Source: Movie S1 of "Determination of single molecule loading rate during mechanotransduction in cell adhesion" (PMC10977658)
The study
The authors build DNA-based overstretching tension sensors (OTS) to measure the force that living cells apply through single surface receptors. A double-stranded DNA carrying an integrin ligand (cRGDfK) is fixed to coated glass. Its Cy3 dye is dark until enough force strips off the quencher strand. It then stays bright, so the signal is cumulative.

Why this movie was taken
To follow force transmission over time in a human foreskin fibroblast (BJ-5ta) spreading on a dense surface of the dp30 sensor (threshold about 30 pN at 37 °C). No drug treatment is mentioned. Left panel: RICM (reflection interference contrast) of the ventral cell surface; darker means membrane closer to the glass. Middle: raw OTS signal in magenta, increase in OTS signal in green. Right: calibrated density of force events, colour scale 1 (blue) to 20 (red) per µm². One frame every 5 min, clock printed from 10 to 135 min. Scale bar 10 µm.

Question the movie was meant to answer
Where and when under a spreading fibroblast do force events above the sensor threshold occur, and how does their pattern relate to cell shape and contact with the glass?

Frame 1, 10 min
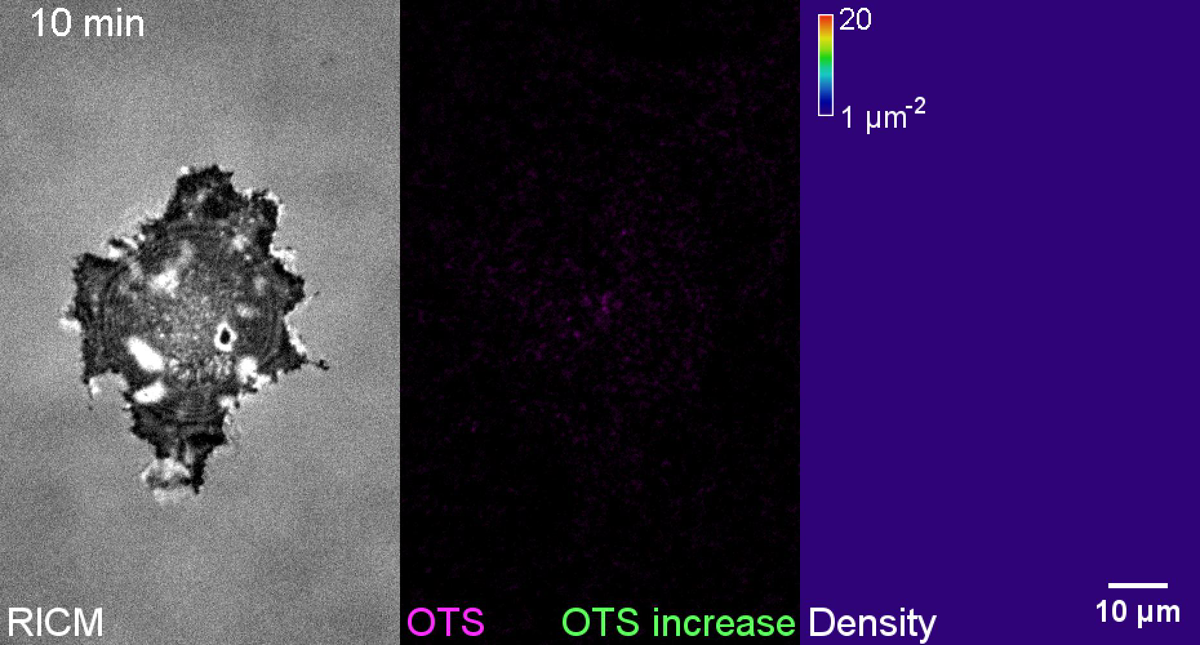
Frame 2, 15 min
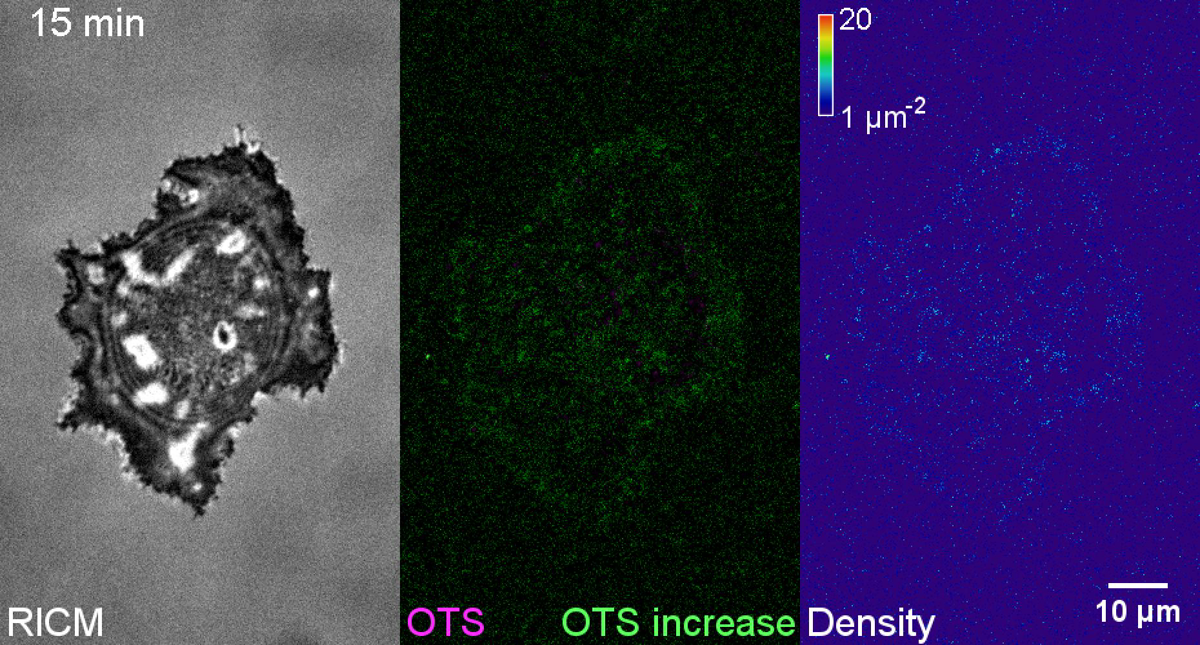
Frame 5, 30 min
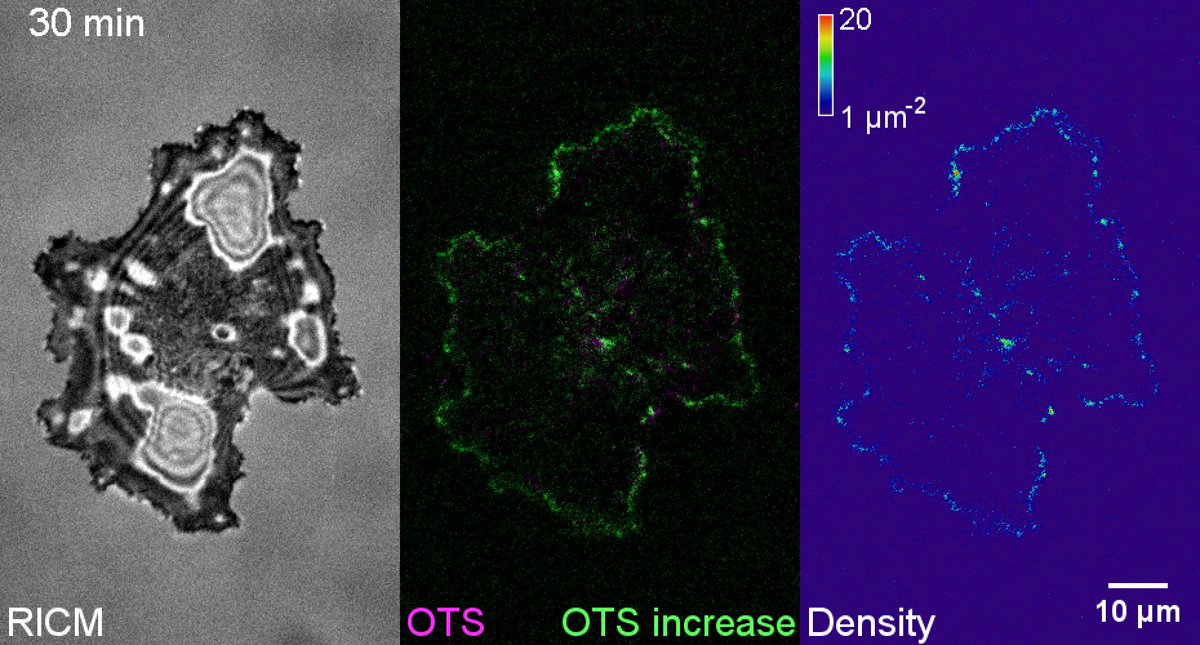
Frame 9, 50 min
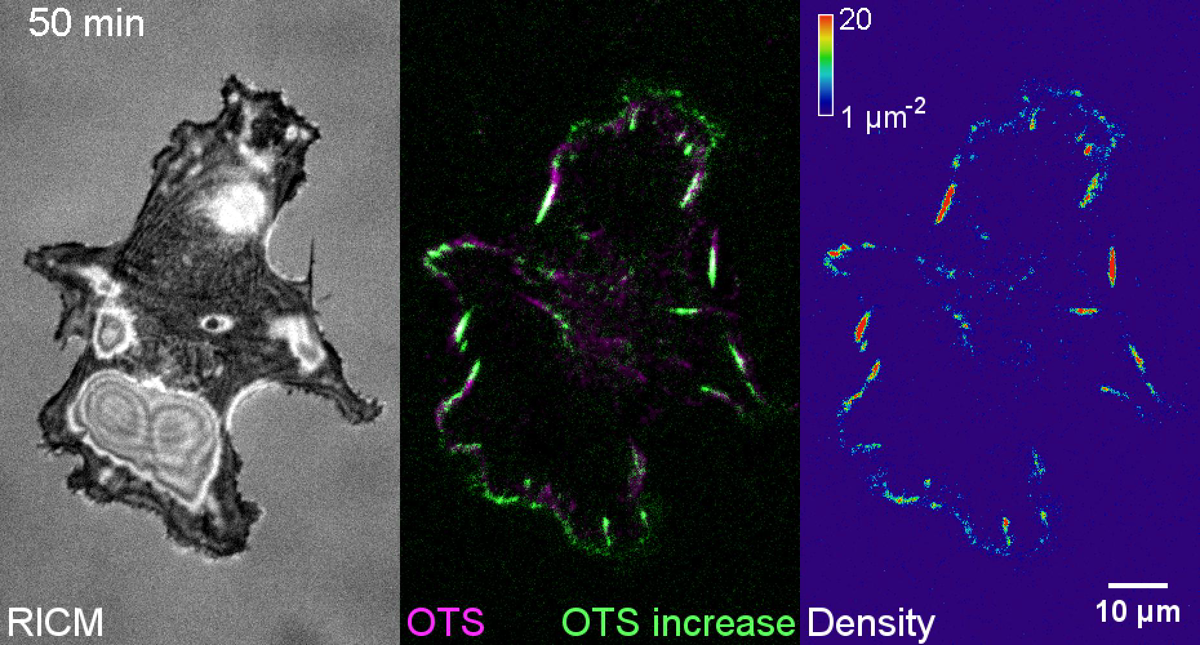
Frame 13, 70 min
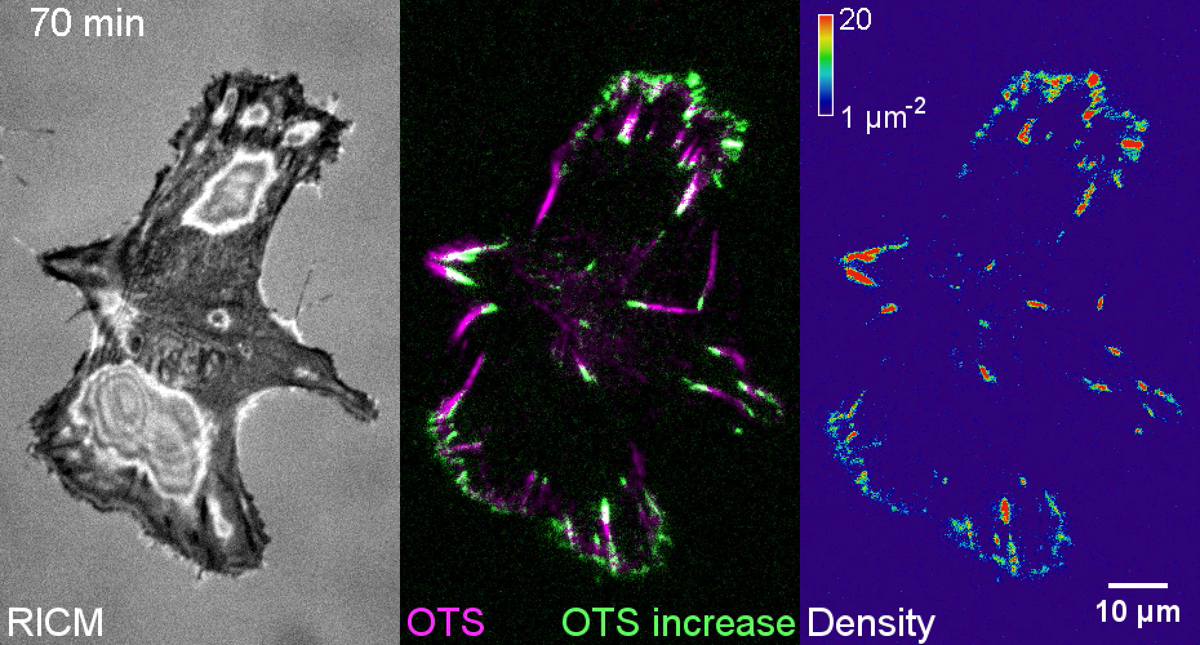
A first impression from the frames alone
Upper dome deflates as the neighbouring edge retracts beside it, then reinflates: possible venting of a fluid pocket. Frames show: at 40 min the large upper dome lies almost against the right edge. At 45-50 min its nested fringes are replaced by a diffuse bright patch, while the edge beside it withdraws into a smooth arc. By 55 min a sharp-rimmed dome is back. The notes record the sinking and reopening but do not link them to the edge. Inference: the dome may be a sealed pocket of medium between the ventral membrane and the glass, emptied when its rim opened to the outside and refilled after resealing. An alternative is a transient rise in cortical tension that flattened the dome and pulled in the edge together. Little strong integrin pulling appears under the flattened membrane.

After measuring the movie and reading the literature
Lifted cell underside sinks beside retracting edge
In one spreading fibroblast, a raised patch of the cell's lower membrane sank towards the glass while the retracting cell edge met its rim and partly rose again afterwards, but only this 1 of 3 sinkings clearly coincided with an opened rim, so escape of trapped fluid is untested and not the favoured cause.

The tests that would decide venting, dye access and faster imaging, cannot be run on this movie. The one that could be run, whether other sinkings also have an open rim, came out mostly against it: 1 of 3.

What is seen is real. In one spreading fibroblast, a large lifted patch of ventral membrane shows about three fringe orders at 30-35 min, two at 40, and a filled bright patch at 45-50. A dark centre returns at 55 min and one to two orders are back by 60-75. On an assumed 0.25 um per fringe, the roof fell from at least 0.6 um to about 0.1 um and recovered to about 0.4 um. Its footprint shrank by a third and stayed small. Other domes stayed sharp, so focus or display scaling does not explain it.

The edge is involved in this event. A notch nears the rim before any sinking. The dark strip between rim and outside is lost at 40-50 min, when the neck reads 127-132, and is back at 55 min, when it reads 66. Strips below optical resolution may have persisted.

Other episodes in the same cell narrow the claim. The right dome collapsed at 50-55 min with a dark strip apparently in place. One end of the upper dome sank again at 90 min with no clear opening on the left, although the 80-85 min readings are unreliable. The lower dome was bridged to the outside at 60 min (176), yet its right lobe fell only slowly. So an open rim is not shown to be needed, nor to be enough. A rough estimate suggests that even a closed 30 nm gap could drain such a pocket within minutes.

By eye, all 3 sinkings lie beside an edge rounding into a smooth arc, but the lower dome had such an edge and did not collapse promptly. I therefore favour local flattening by tension as the edge retracts, with fluid following (about 50%). Venting as the driver is about 20%. Cause and mechanism are inferred throughout. A cell-wide tension rise is unlikely because the lower dome widened meanwhile. Little new force signal appears under the flattened roof.

The paper does not discuss this in the passages read, and Figs 2, 3, 4, S3, S4 and S5 do not show it. Fig. S4 has persistent domes in a second cell. Movies S2 and S3 lack comparable domes. The nearest paper opened, PMC10656516, shows blister collapse and discharge in vesicles. What remains new is one timed event in one living cell.

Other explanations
1. Sealed pocket that vents through the broken rim, about 20% (lowered after the extra test). For: the frame match at 40-55 min. Against: only 1 of 3 sinkings had a clear opening. The right dome collapsed at 50-55 min with a dark strip in place, its contact reading darkening from 0.79 to 0.32 of the scale from 40 to 55 min. The lower dome's neck read 121 at 50, 113 at 55 and 176 at 60 min, yet it kept about 3 orders to 55 and its right lobe fell only slowly, to 1-2 by 70-80 min; that slow fall could be a weak venting response. The second sinking of the upper dome at 90 min had a left-side reading of 127-128 against background 143 and a visible dark strip. Rough estimate (inference): a closed 30 nm gap could drain about 70 um3 within minutes at tens of Pa, so no open rim is needed.
2. Cell-wide rise in cortical tension, about 12%. For: two domes collapse within 10 min. Against: the lower dome widens and keeps its rings.
3. Active re-adhesion from the sides, about 13%. For: the footprint shrinks by a third and does not recover. Against: the patch stays bright and little force signal appears; weaker forces would be invisible.
4. Optical artefact or wrong fringe reading, about 5%. Against: sharp neighbours and continuous loss and return of rings.

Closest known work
PMC10656516 (opened by passages), the nearest: water blisters between adhered vesicles and a supported bilayer or another vesicle fuse, collapse and can discharge to the outer medium. Same: pockets at an adhesive interface, drainage and healing. Different: osmotic shock, no cytoskeleton, no retracting cell edge. Left as new: in one living fibroblast, sinking and partial re-lifting of one ventral pocket timed with loss and return of the contact strip at the edge.
PMC9944300 (opened by passages): model of giant vacuoles as inverse blebs; collapse in about 4-6 min when the pressure drop is removed, slower with less cortical tension. Different: endothelium under flow, a model.
PMC10787898 (abstract opening only): basal membrane height fluctuations in HeLa de-adhesion.
Ten searches, many with off-topic hits, found no direct match: weak evidence of absence.

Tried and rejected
Whole-window route measure: routes crossed the cell. It read the upper dome as open at 80-90 min too, which prompted the late test. That late test is itself weak: at 80 min no local background was found, and the 85 min value (144-145, background 145) sits at inconsistent places, so an opening at 85 min is neither shown nor excluded. The first windowed measure also read the lower dome as open at 40 min and 50-60 min; the local neck reading does not support 40 min (80-82). The automatic edge tracker jumped and was not used. Two scripts failed. Cell-wide tension was rejected because the lower dome grew. Positive check: both right-hand necks read 62-70 when closed at 30 min.

